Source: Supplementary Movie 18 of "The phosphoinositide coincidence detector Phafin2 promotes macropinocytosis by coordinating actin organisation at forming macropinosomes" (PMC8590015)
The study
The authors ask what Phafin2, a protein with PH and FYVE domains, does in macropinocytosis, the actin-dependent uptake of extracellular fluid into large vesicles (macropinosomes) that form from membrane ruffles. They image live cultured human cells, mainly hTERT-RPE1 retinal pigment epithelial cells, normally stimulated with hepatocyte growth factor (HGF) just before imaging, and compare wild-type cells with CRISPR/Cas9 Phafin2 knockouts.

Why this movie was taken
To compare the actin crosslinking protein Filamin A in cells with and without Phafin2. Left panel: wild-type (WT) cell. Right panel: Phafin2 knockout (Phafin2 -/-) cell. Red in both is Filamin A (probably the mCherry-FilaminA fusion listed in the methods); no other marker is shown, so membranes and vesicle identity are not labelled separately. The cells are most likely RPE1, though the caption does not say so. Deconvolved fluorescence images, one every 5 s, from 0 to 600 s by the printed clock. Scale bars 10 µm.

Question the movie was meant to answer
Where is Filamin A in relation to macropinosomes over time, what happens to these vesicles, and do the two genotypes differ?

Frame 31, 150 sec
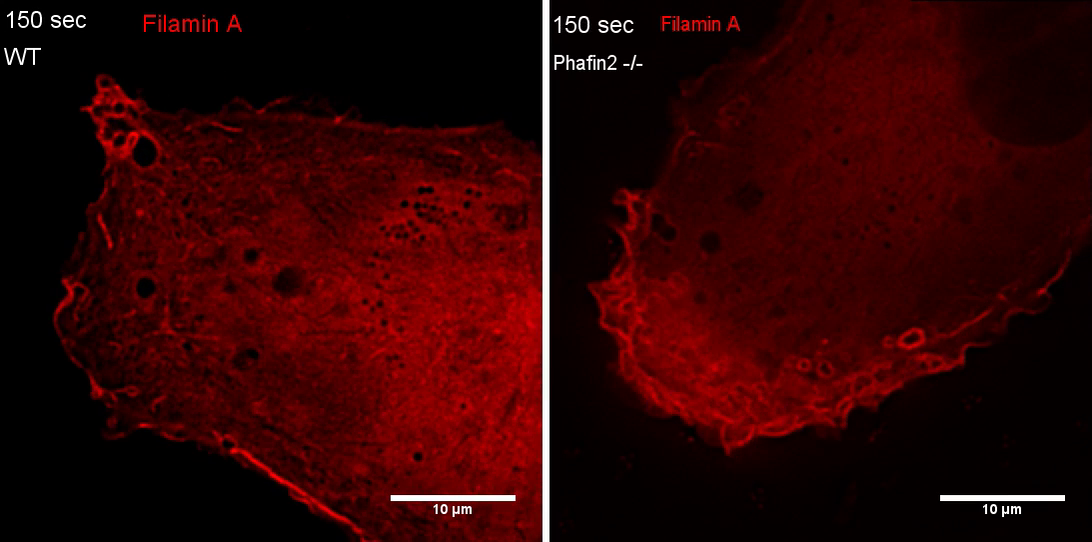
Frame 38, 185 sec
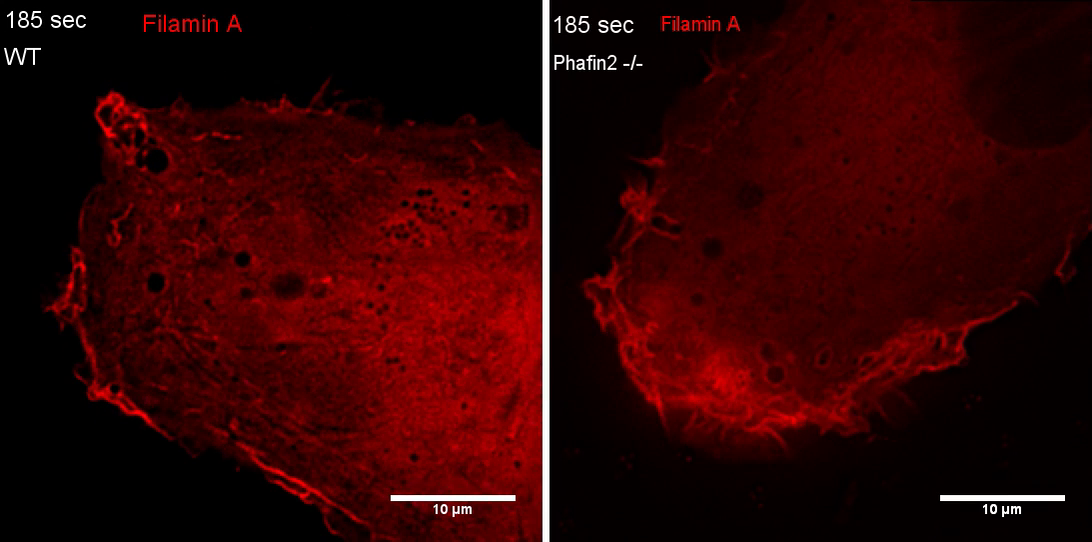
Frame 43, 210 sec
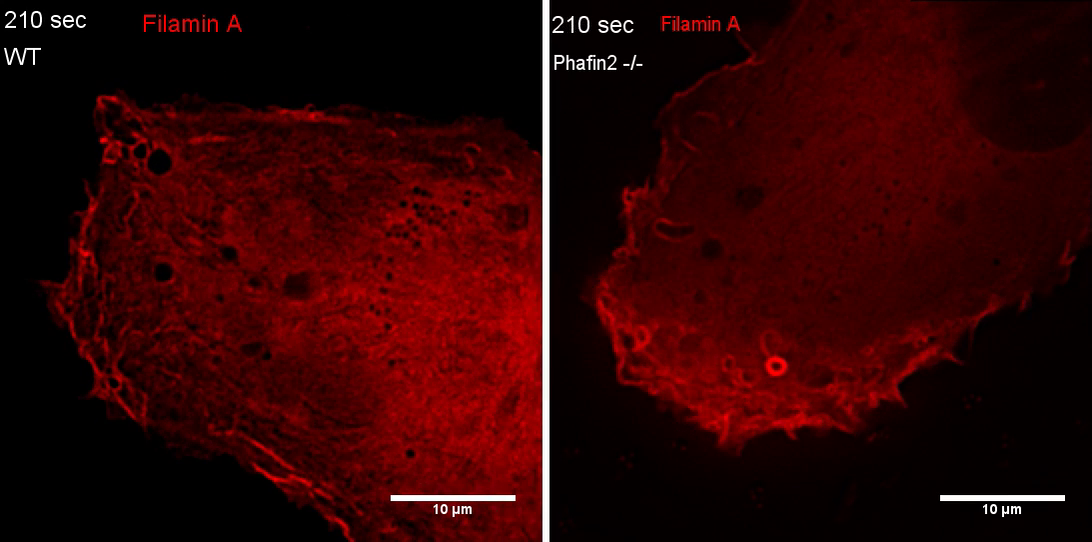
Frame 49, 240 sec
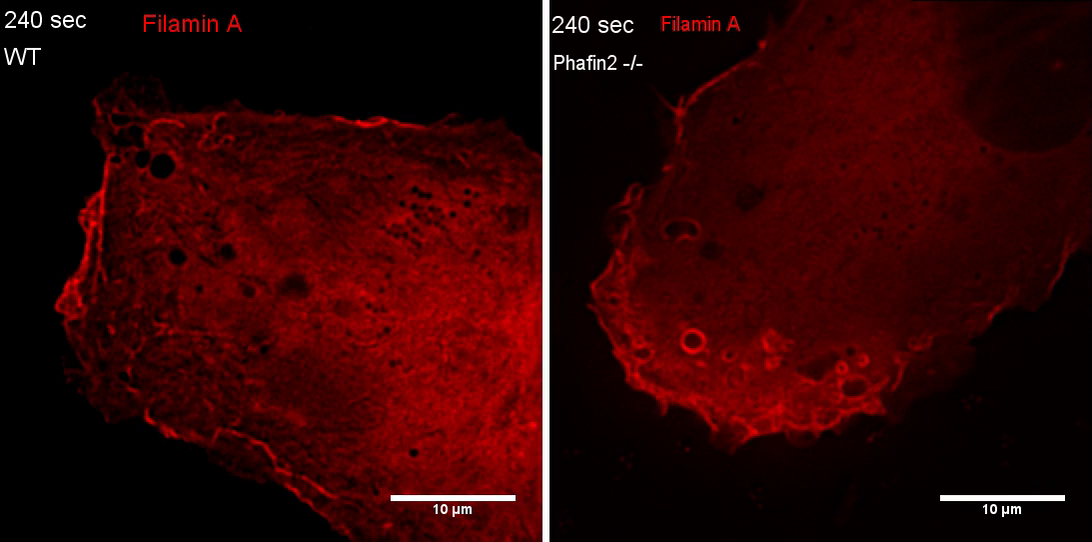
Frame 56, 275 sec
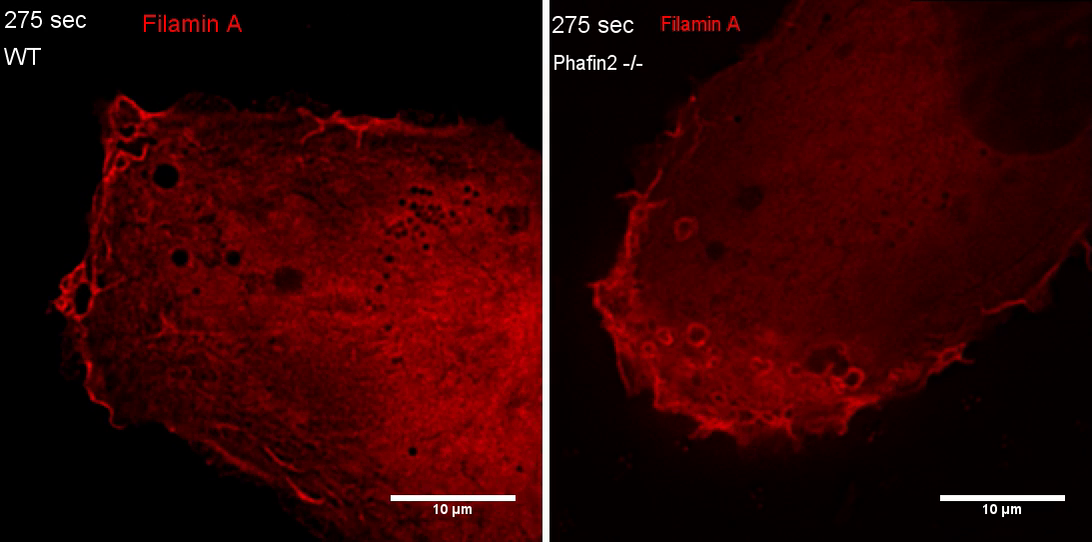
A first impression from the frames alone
A bare vesicle acquires a thick Filamin A ring that fills inward, then vanishes. Seen: an almost rimless void of about 1.3 µm at 185 s carries a thick, bright ring by 200-205 s. Its lumen narrows while the outer edge stays near 1.8 µm, and only a bright patch is left at 240 s. Persistence of a coat inherited from the cup would not give this sequence, because the vesicle passes through a bare state first. Inference: the coat may assemble after a pore reopens to the plasma membrane and then squeeze the vesicle, as actin coats do on fused secretory vesicles. It may instead be an actin response on a sealed vesicle that retains the wrong phosphoinositide. If the first is right, recoating is a consequence of failed sealing rather than its cause.

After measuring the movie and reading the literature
Weakly coated vesicle gains Filamin A, then shrinks
In one cell lacking Phafin2, two newly formed fluid-filled vesicles that had little or no Filamin A on their rims gained a bright Filamin A shell within about 25 seconds, became smaller and disappeared from view; what causes this is untested.

The tests that would settle the mechanism are missing: no membrane, pH, dye or z information exists in this movie, and no other movie opened shows Filamin A in a knockout cell. What follows rests on two vesicles in one knockout cell.

What is seen. At 180-185 s the first vesicle is a dark disc with a rim only 13-24% above local cytoplasm. By 210 s the rim is 2.6 times background, and the summed rim signal has risen between 4.5- and 12-fold depending on the starting frame, more than the roughly 2.6-fold that shrinkage of a fixed coat could give. It then fades and is almost gone by 240 s. The outer edge does not hold steady as first described: its radius falls from 1.08 to 0.60 um, so the shell contracts as a whole, and clipped display values exaggerate its thickness. Nor is it an isolated bare void: it swells against an older void that shrinks. A second vesicle goes from no measurable rim to a bright ring in about 25 s, shrinks modestly and is lost, though it may have entered the plane. Global focus is steady.

What it means is less certain. One wild-type vesicle in the same movie also has a Filamin A pulse, 98 to 181 and down to 58, and one wild-type macropinosome in Movie 16 gains Lifeact as it is squeezed. So a pulse alone does not show a reopened pore. But the wild-type rim was already visible beforehand and partly returns by 205 s, its apparent narrowing lies at my search limit, and both Movie 17 and the paper's average over 46 macropinosomes show decline without a late pulse. A genotype difference in how the pulse ends is therefore not established here. Other knockout vesicles start with a clear rim, in line with retention.

The paper reports that knockout vesicles retain Filamin A until collapse, 21 of 30 in Supplementary Fig. S5c (read from the bars). S5b looks like a neighbouring vesicle of this movie and already shows a partial rim growing fuller. About five vesicles that removed Filamin A still collapsed. The outcome is published; the weakly coated interval is visible but unnamed.

Coats that assemble on fused secretory granules and then contract are a fair but untested analogy. I favour a coat pulse on a nascent vesicle followed by contraction, about even odds. The most novel reading left is recoating of an escaped lobe, with Phafin2 preventing it, at 0.18.

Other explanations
Pore reopens first, then a coat forms and compresses, as on fused secretory granules (about 15%). For: coats form 7.4 s after lamellar-body fusion and then contract; a tubule joins a collapsing vesicle in knockout Movie 12. Against or missing: no pore, pH or dye marker; 1 wild-type vesicle has a similar pulse without vanishing; Movie 12 empties in about 10 s, v1 in about 45 s. | Different vesicle or cup entering the plane (about 15% for v1, 30% for v2). Against for v1: dark lumen (44-48) and moves under 4 px per frame from 180 s, before brightening; global focus flat. Local z movement is not excluded. | Retention or thickening of a coat inherited from the cup (about 15%). For: rim is already 24% above background at 185 s, the authors score 21 of 30 knockout vesicles as retained, and other knockout vesicles start coated. Against: at 180 s rim is near background and summed signal rises several-fold. The parent void was not followed back to closure. | Recoating of a lobe that left its coat: see novel case; a version of the best explanation. | Pure concentration of a fixed coat by shrinkage: rejected as sole cause on the measured numbers, subject to unknown display scaling.

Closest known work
Nearest, opened: PMC8590015 (source paper, passages and figures): same movie, Filamin A-coated collapse already reported for 30 knockout vesicles; left as new is only the weakly coated interval before the bright shell on 2 vesicles. PMC4359923 (opened, passages): actin coats form on fused lamellar bodies and contract with myosin II, cofilin and alpha-actinin; same order of coating then contraction, but exocytic granules with fusion shown, and no macropinosome or Phafin2 in the passages read. Not opened, abstracts only: PMC6700138 (actin coat after fusion-pore opening, surfactant vesicles); PMC2920849 (actin polymerisation around phagosomes inhibits emptying); PMC8355319 (macropinosome formation and sealing in 3D). Seven searches were run, titles and abstracts only, so a nearer report may be missed. Repeated phagosome actin flashing is a lead from memory; searches did not retrieve it.

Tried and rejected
Automated survey of rising rings: the first version missed v1, so failed its positive control and is discarded. The second finds v1 and v2 and gives 21 of 154 knockout and 41 of 490 wild-type tracks, which is no clean genotype difference; montages show many hits are ruffle folds, edge cups or shape changes, so no rate is claimed. Only the first 12 hits of each genotype were viewed; among the knockout ones v1 and v2 are the clear weak-to-bright cases and others start with a rim. Two scripts returned nothing. Vesicle at x 683, y 229 rejected as a third case because it has a partial rim from 215 s. Wild-type narrowing and v2 sizes before 230 s withdrawn because they sit at search limits. A sixth movie was refused.

